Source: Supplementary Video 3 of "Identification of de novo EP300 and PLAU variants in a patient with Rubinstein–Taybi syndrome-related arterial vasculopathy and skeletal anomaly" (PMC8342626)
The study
The authors start from a patient with skeletal anomalies related to Rubinstein–Taybi syndrome and with arterial disease. They use zebrafish to test what the genes EP300 and PLAU do in blood vessels, lowering the fish versions (ep300a, ep300b, plaua, plaub) with translation-blocking morpholinos (MOs) injected at the one-cell stage.

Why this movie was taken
It is one of a set filming blood flow in the intersegmental vessels (ISVs) of the trunk, with control, ep300a, plaub and ep300a/plaub MO larvae in separate movies. This one is a live, anaesthetised, agarose-embedded Tg(gata1:dsred) larva injected with ep300a MO (7.6 ng is the dose given), at 3 days post-fertilization. Red blood cells carry a red fluorescent protein, shown orange-red on black; vessel walls are not labelled. Single panel, lateral view of the trunk, dorsal up, anterior left. The methods say blood flow was recorded for 30 s; the frame interval and playback speed are not stated. No clock or scale bar is visible in the frames supplied.

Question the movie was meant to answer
How do red blood cells move through the ISVs of a larva injected with ep300a MO?

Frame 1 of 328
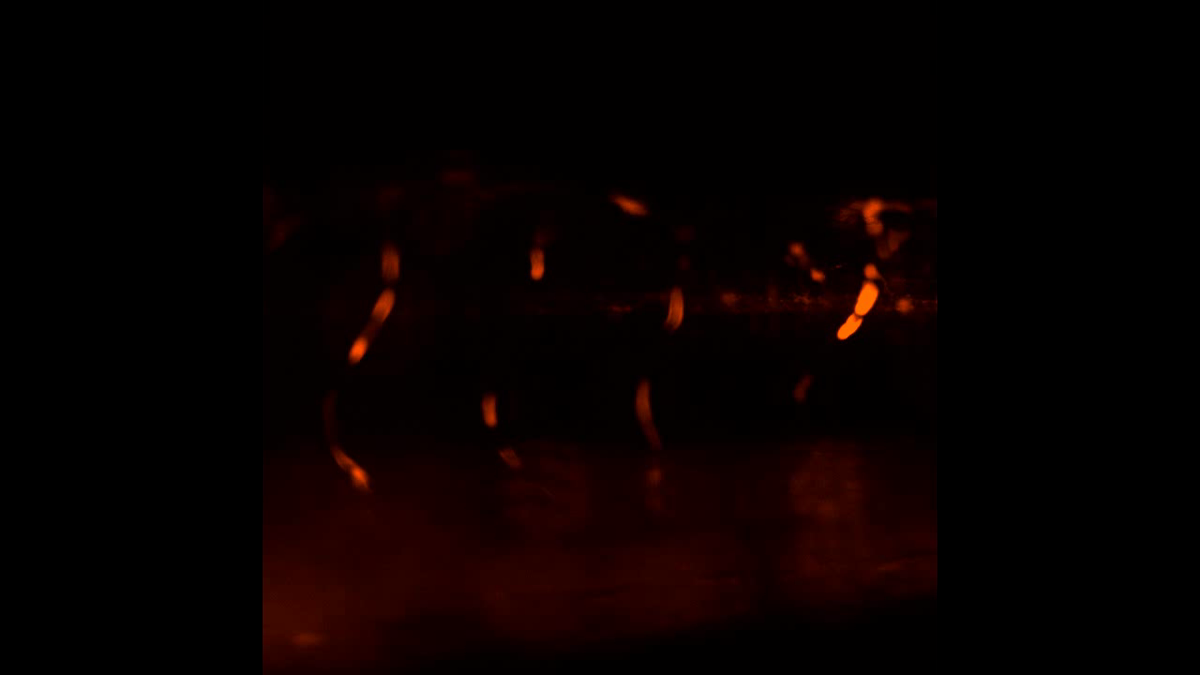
Red blood cells carrying DsRed trace the trunk circulation of this 3-day larva, and because the vessel walls are unlabelled, lumens show only where cells occupy them. In zebrafish at this age, the heart drives blood along the dorsal aorta. Arterial ISVs carry it dorsally between the somites to the dorsal longitudinal vessel, and venous ISVs return it to the cardinal vein. These capillary-width tubes pass red cells roughly in single file, so flow depends on heart output, an open lumen and sound connections at both ends. The morpholino should lower Ep300a, a histone acetyltransferase and transcriptional coactivator; the movie asks whether red cells still pass through the ISVs normally.

Here, red cells mark parts of four ISVs, so blood has entered all four. In the first two, most cells are short, separate ovals; in the third they are fainter and one is drawn out along the vessel, probably smeared by movement during the exposure. In the most posterior, two cells sit end to end as bright ovals, which could mean slow or halted cells, a pause between heartbeats or simply better focus. The diffuse ventral glow probably comes from out-of-focus blood in the axial vessels. One frame cannot give direction, so arterial and venous ISVs remain unassigned.

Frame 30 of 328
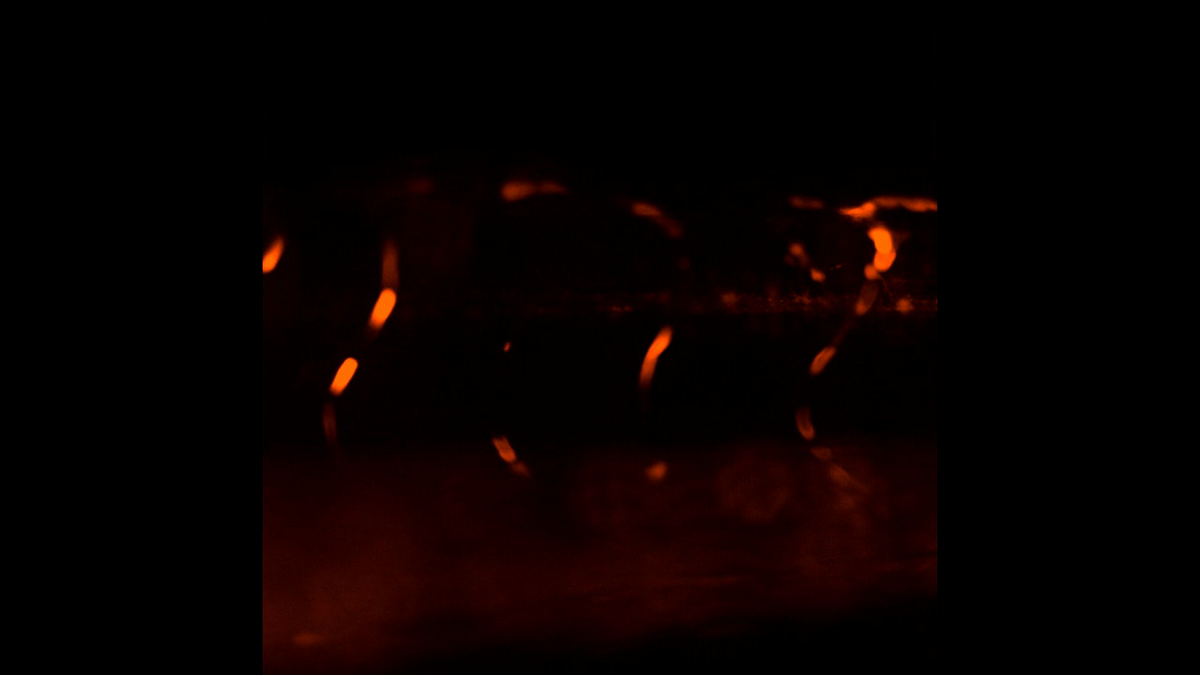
Red cells are crossing these ISVs, and the vessels now show their direction. In the most posterior ISV, the end-to-end pair moves ventrally and leaves at the ventral end while new cells follow from the dorsal side, so the pair was slow rather than halted and this is probably a venous ISV draining toward the cardinal vein. The second ISV behaves the same way.

In the first and third ISVs, cells enter at the ventral root and climb to the dorsal end within roughly ten frames, so both are probably arterial. Their cells smear into long streaks and shorten to compact ovals about once every six frames, several times in this interval, as expected if each heartbeat drives a surge. Cells from the third ISV run anteriorly along the dorsal longitudinal vessel, an open link between supply and drainage. Some cells from the first ISV also run anteriorly, toward a further ISV at the anterior edge of the field, where cells then descend. So ep300a MO has not blocked perfusion here; whether it slows it needs the control.

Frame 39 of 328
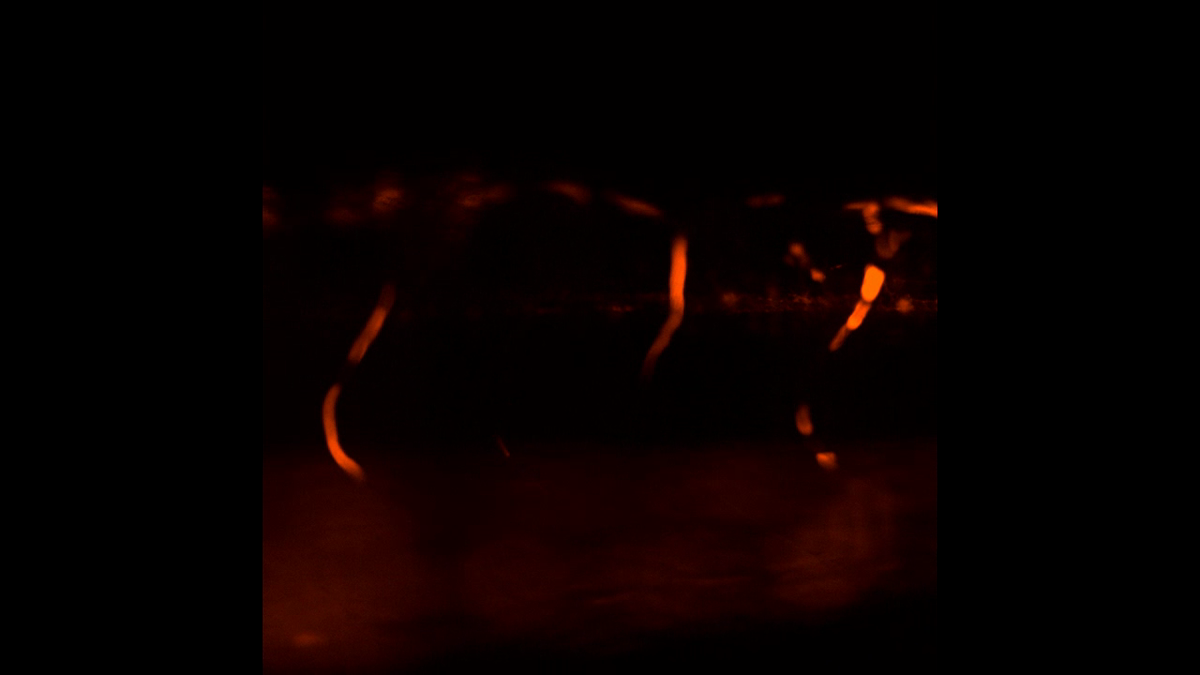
The first and third ISVs keep their arterial pattern. Their red cells climb dorsally in surges, creeping as compact ovals during the slow phases and racing into long streaks during the fast ones. Two surges, one early and one at the end of this interval, fit the pressure pulse of the heartbeat arriving through the dorsal aorta. In the venous posterior ISV, red cells descend in short steps without stretching into comparable streaks, because they move only a few tenths as fast. Its two dorsal cells, crowded together at first, now advance in single file along the narrow lumen.

The second ISV drains its last clear cell and is left nearly empty, but a speck much smaller than a red cell, perhaps a cell fragment, runs from mid-vessel to the ventral turn, so plasma probably still flows there. Cells leaving the third ISV move anteriorly along the dorsal longitudinal vessel.

Between the third and posterior ISVs, one elongated red cell drifts anteriorly from the posterior fork along the dorsal longitudinal vessel and almost stops. This link probably carries little flow because blood enters it from both ends at similar pressure.

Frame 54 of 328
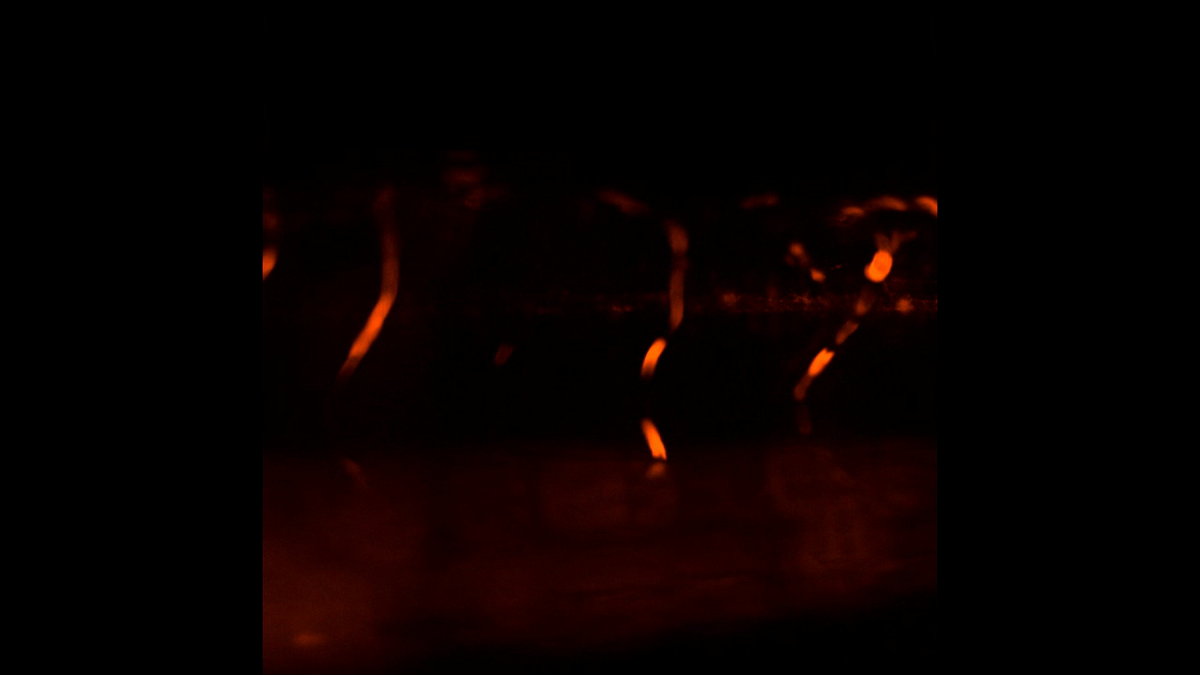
The second ISV is still perfused: a faint red cell enters its dorsal part, descends to mid-vessel and slows there, so the emptiness I noted was a gap between cells, not a stopped vessel. In the arterial third ISV, the column of red cells clears dorsally, then fresh cells enter from the ventral root and climb, stretching into a streak at each beat. This uneven supply upstream, plus uneven splitting at branches, could explain such gaps.

Much of the third ISV's output passes the second ISV altogether. Its cells run anteriorly to a junction between the first two ISVs, where cells from the first ISV arrive from the opposite side; there they swell into large, dim discs that sink ventrally. They are probably leaving the focal plane into a draining vessel on the other side of the trunk.

In the posterior venous ISV, the pair squeezes together and the trailing end becomes notched, while a broad oval cell enters behind from the dorsal side. These shapes probably reflect flexible, nucleated red cells folding to fit a narrow lumen, though overlapping cells could also produce the notch. The stationary, branched bodies nearby are probably non-blood cells expressing the reporter, not trapped red cells.

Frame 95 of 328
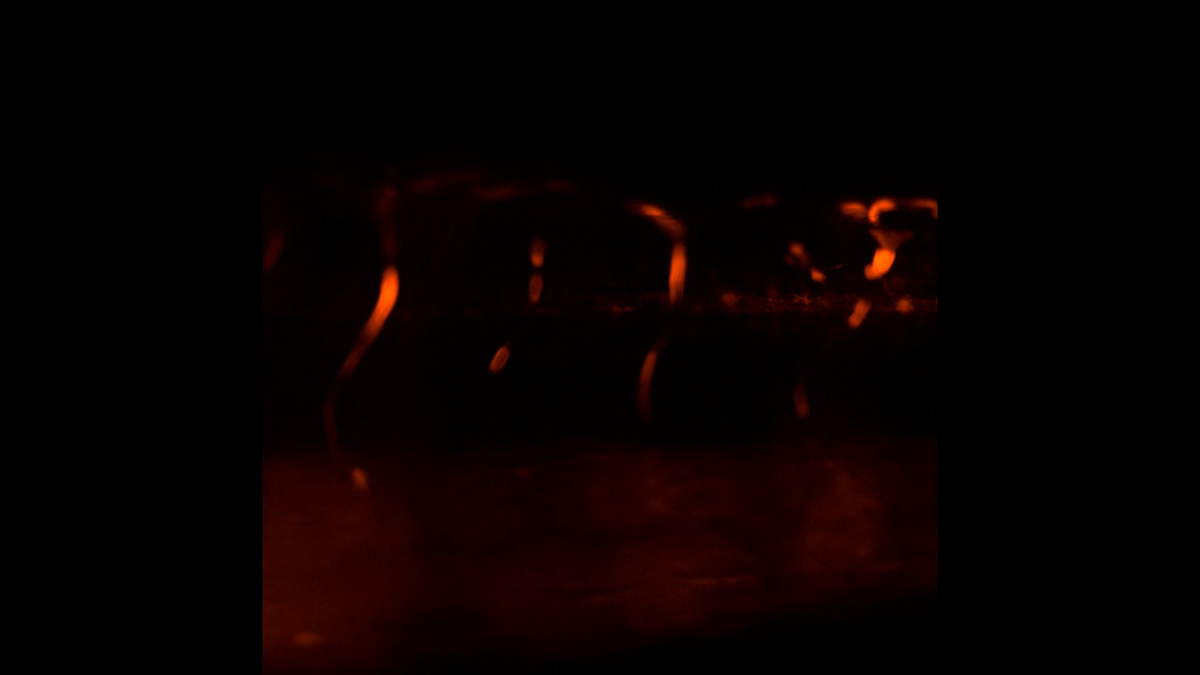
Red-cell supply to the two draining vessels changes in opposite directions. The second ISV, nearly empty before, now receives a regular supply: cells enter dorsally and descend, and three are present at once by the end. The posterior venous ISV goes the other way, its crowded train emptying at the ventral turn and leaving only a few widely spaced cells. The two have separate feeds, the second ISV from the third ISV's stream and the posterior one from the posterior fork, so each change probably reflects local splitting rather than an exchange between them.

At that fork, arriving blood divides between the posterior ISV and the dorsal longitudinal vessel running further posteriorly. For the last several frames a bright red cell hangs folded over the apex with one end in each outflow while others pass, a behaviour called lingering in branching microchannels (PMC11480766).

The arterial first and third ISVs streak and shorten together at each beat, as expected if one heartbeat drives both. Cells in the posterior ISV also speed up at each beat, so the pulse reaches this venous side. The round body beside that ISV stays put and bears a thin process, so it looks like a neuron rather than a blood cell.

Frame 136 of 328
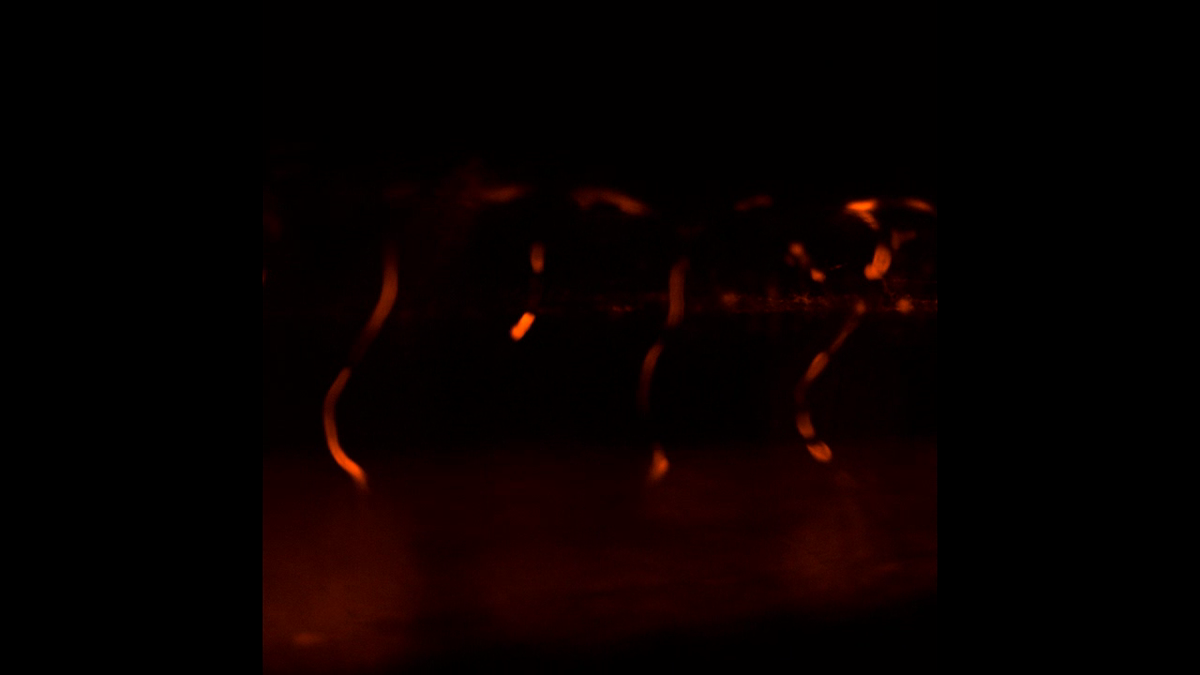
The posterior venous ISV refills, so its earlier thinning was a pause in red-cell supply rather than failing drainage. Cells leave the dorsal junction one after another, form a single-file train and reach the ventral turn. The second ISV passes through the opposite state: its three cells drain ventrally, mid-vessel empties, then a bright cell and a follower come down from the dorsal side. These reversals support fluctuating partition of cells in the dorsal network, with no lasting block in either vessel.

The cell hooked across the posterior fork slips into the posterior branch soon after the interval begins, and others divide there after it, so cells are delayed at the fork only briefly. A small body beside that dorsal segment stays put as blood passes, so it is probably non-blood and may have added to the apparent crowding.

Arterial cells still alternate between compact and streaked at each beat. The third ISV can show compact cells while the first shows a faint streak, but over the interval the two surge in phase, so such moments probably reflect different cell spacing rather than separate timing. The elongated cell parked between the third and posterior ISVs has hardly moved.

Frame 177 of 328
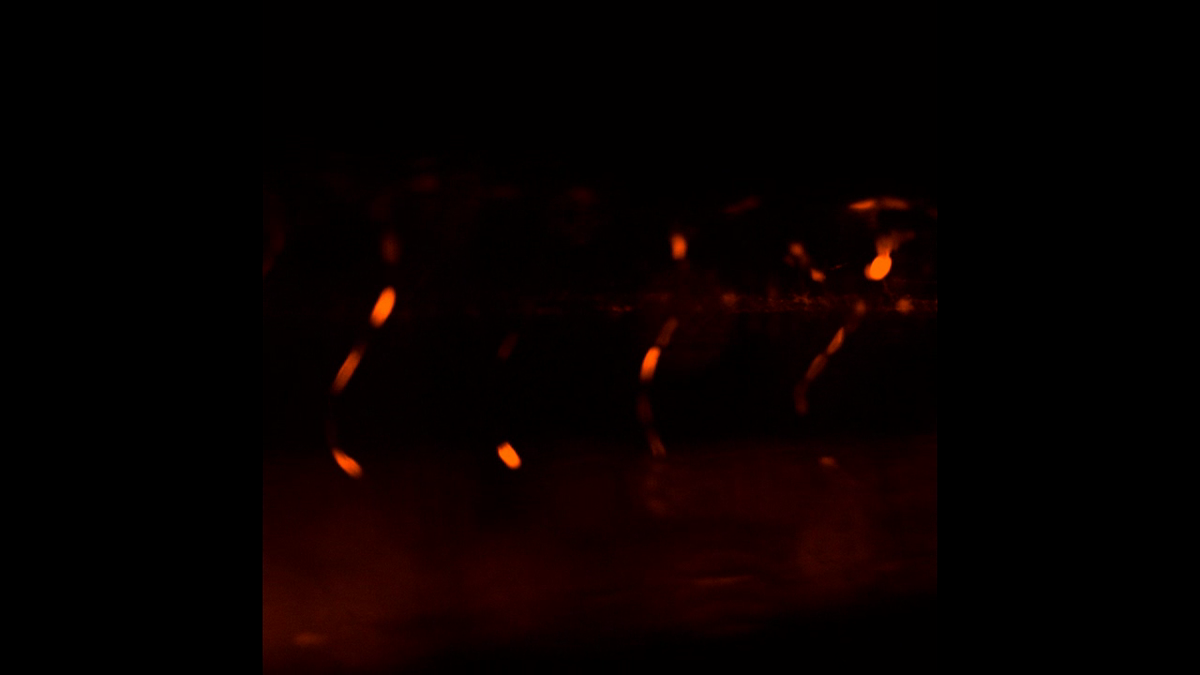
The second ISV now gives the clearest view of venous drainage: one bright red cell enters dorsally after the earlier pair has gone ahead, then descends the visible vessel to its ventral turn in about five heartbeats. It steps forward at each beat, so the pulse reaches this vein in smaller form. It also slows in mid-vessel for nearly two beats before speeding up, too long for one pause between beats, while the posterior ISV keeps its pace; flow through this one vein probably dipped. A faint follower shows that supply continues.

In the arterial first and third ISVs, streaks give way to compact cells at each beat, in step with one another. Both carry fainter, sparser cells midway, a dip in arterial red-cell supply that recovers by the end.

The posterior ISV's train drains and is replaced by a fainter file of cells, while a bright oval cell arrives at the dorsal fork. Cells had moved through the fork in the meantime, so this is renewed arrival rather than lasting obstruction. All four ISVs remain perfused in this ep300a MO larva.

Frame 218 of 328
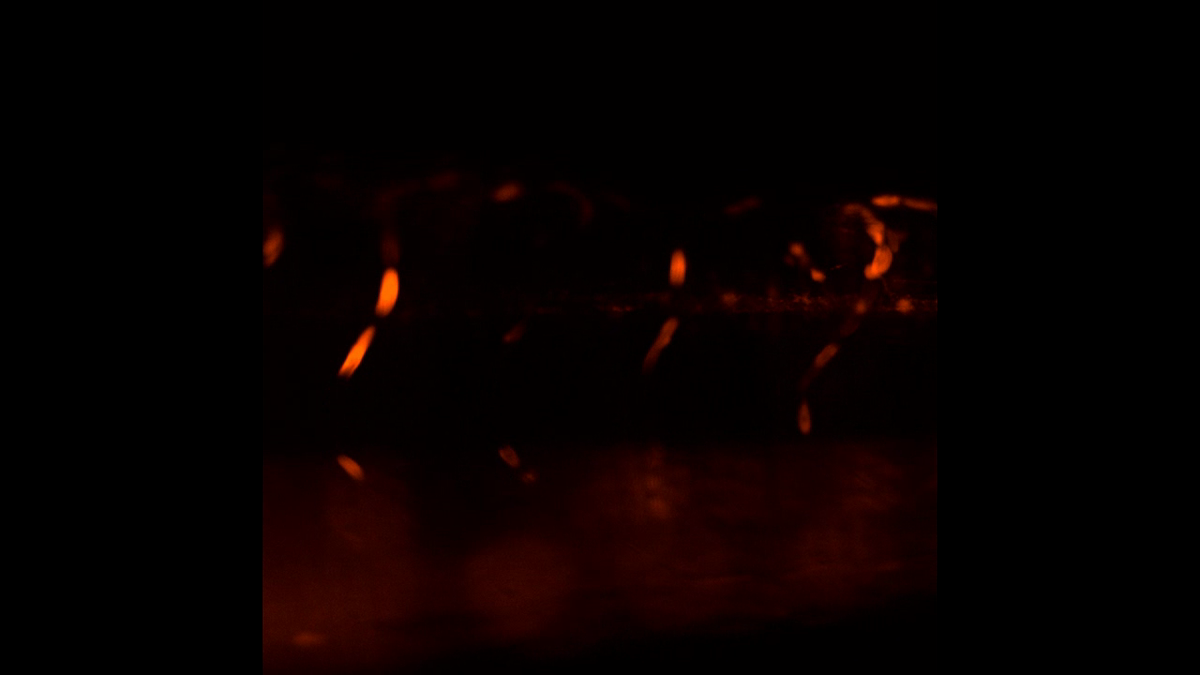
The second ISV draws its red cells from the third ISV's stream through a narrow, curved side branch of the dorsal longitudinal vessel. Cells from the third ISV run anteriorly; most stay in the main vessel, but near the end of the interval one bends off into this branch, drawn out over its mouth. Meanwhile a bright cell enters the second ISV dorsally, descends with a follower and reaches the ventral turn. So narrow a feed probably explains why this vein carries few cells. Input to the third ISV then thins: its ventral part loses clear cells, and two separated cells remain dorsally. This gap in arterial supply could later appear downstream.

The posterior venous ISV receives cells in bursts. The bright cell at its dorsal fork passes through and descends unusually fast to the ventral turn, and the vessel nearly empties before another group descends. New cells now bend through the fork, again showing passage rather than blockage.

The first ISV streaks at every beat and ends compact, in a slow phase of the heartbeat. Perfusion persists in all four ISVs.

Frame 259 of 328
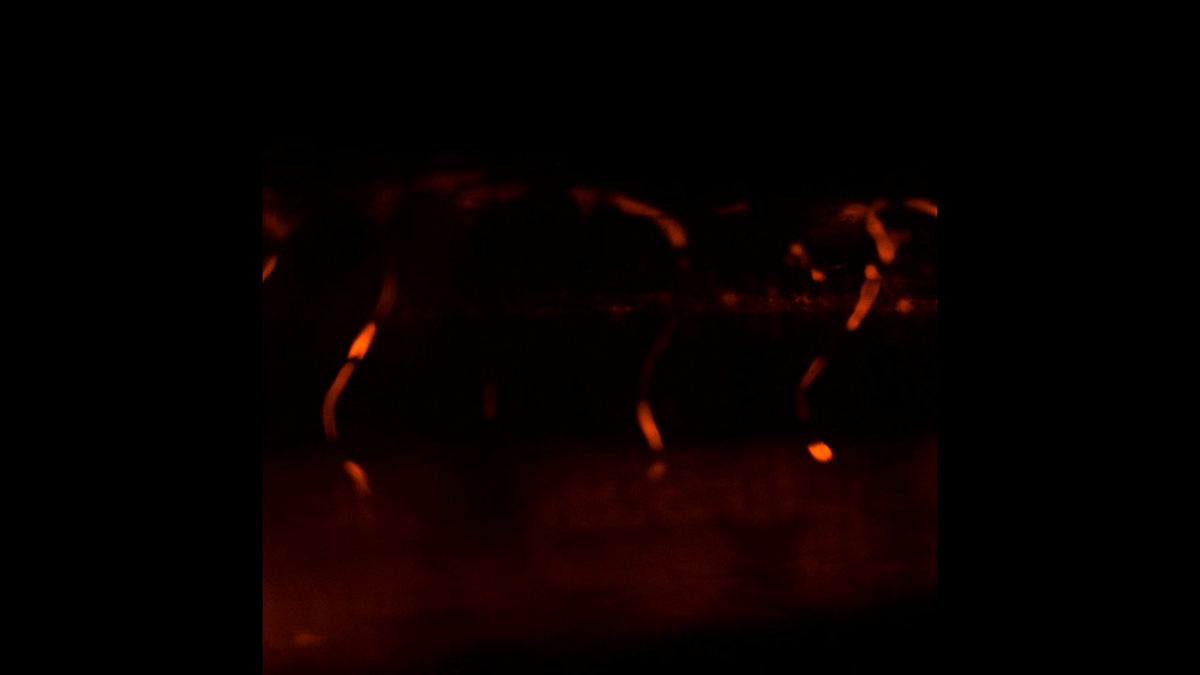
The arterial third ISV regains its red-cell supply, so the gap I noted was temporary. New cells enter from the ventral root, surges draw them into nearly continuous streaks along the vessel, and trains then feed anteriorly into the dorsal longitudinal vessel. The first ISV also streaks at each beat and ends with compact cells, as expected if the heartbeat paces both.

In the second ISV, flow slows to about half while the cell caught in the narrow side branch works its way through, then quickens as cells enter the vein, so a red cell in this tight feed probably throttles it. One bright cell then drains at the ventral turn. A second follows and is in mid-vessel at the end, where it looks faint because that stretch lies out of best focus; the supply has thinned but not failed.

The posterior venous ISV keeps delivering cells to its ventral turn. The small knob at its dorsal segment stays in place as cells pass, so it is the stationary body noted earlier rather than a pinched cell tail. No ISV shows lasting arrest in this ep300a MO larva.

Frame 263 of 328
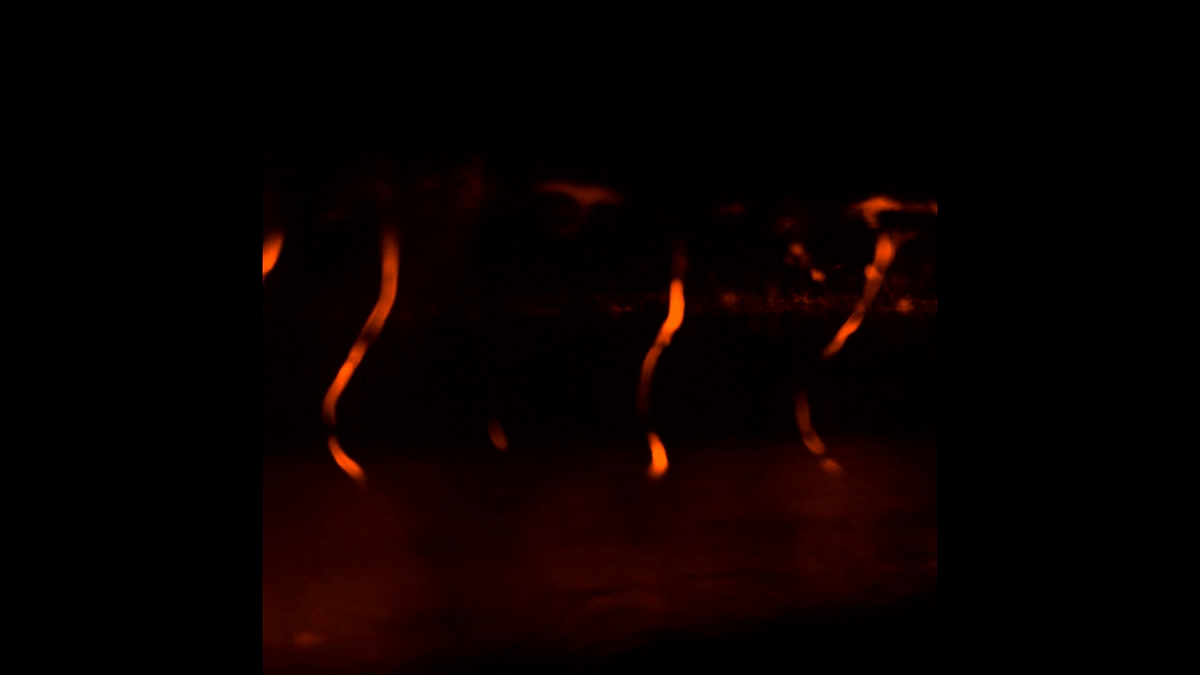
One heartbeat drives arteries and veins almost together within this short interval. In the arterial first and third ISVs, compact red cells first creep dorsally, then speed up together and stretch into streaks, the third climbing well past mid-vessel as a fresh cell enters its ventral root. This close match supports a shared cardiac drive.

The posterior venous ISV follows the same beat in damped form. Its cells descend in small steps while the arterial cells creep, and its dorsal train lengthens and moves further in the same frame in which the arterial surge peaks. The arteries begin to accelerate about a frame earlier, but one beat at this sampling cannot establish a delay. The bright cell at the ventral turn slips out of view as two fainter cells close in, and the dorsal knob stays put while cells slide past, again favouring a non-blood body.

The second ISV's remaining cell keeps moving ventrally and begins to brighten as it returns toward focus. No clear follower has entered behind it, so the vein still drains but is sparsely supplied.

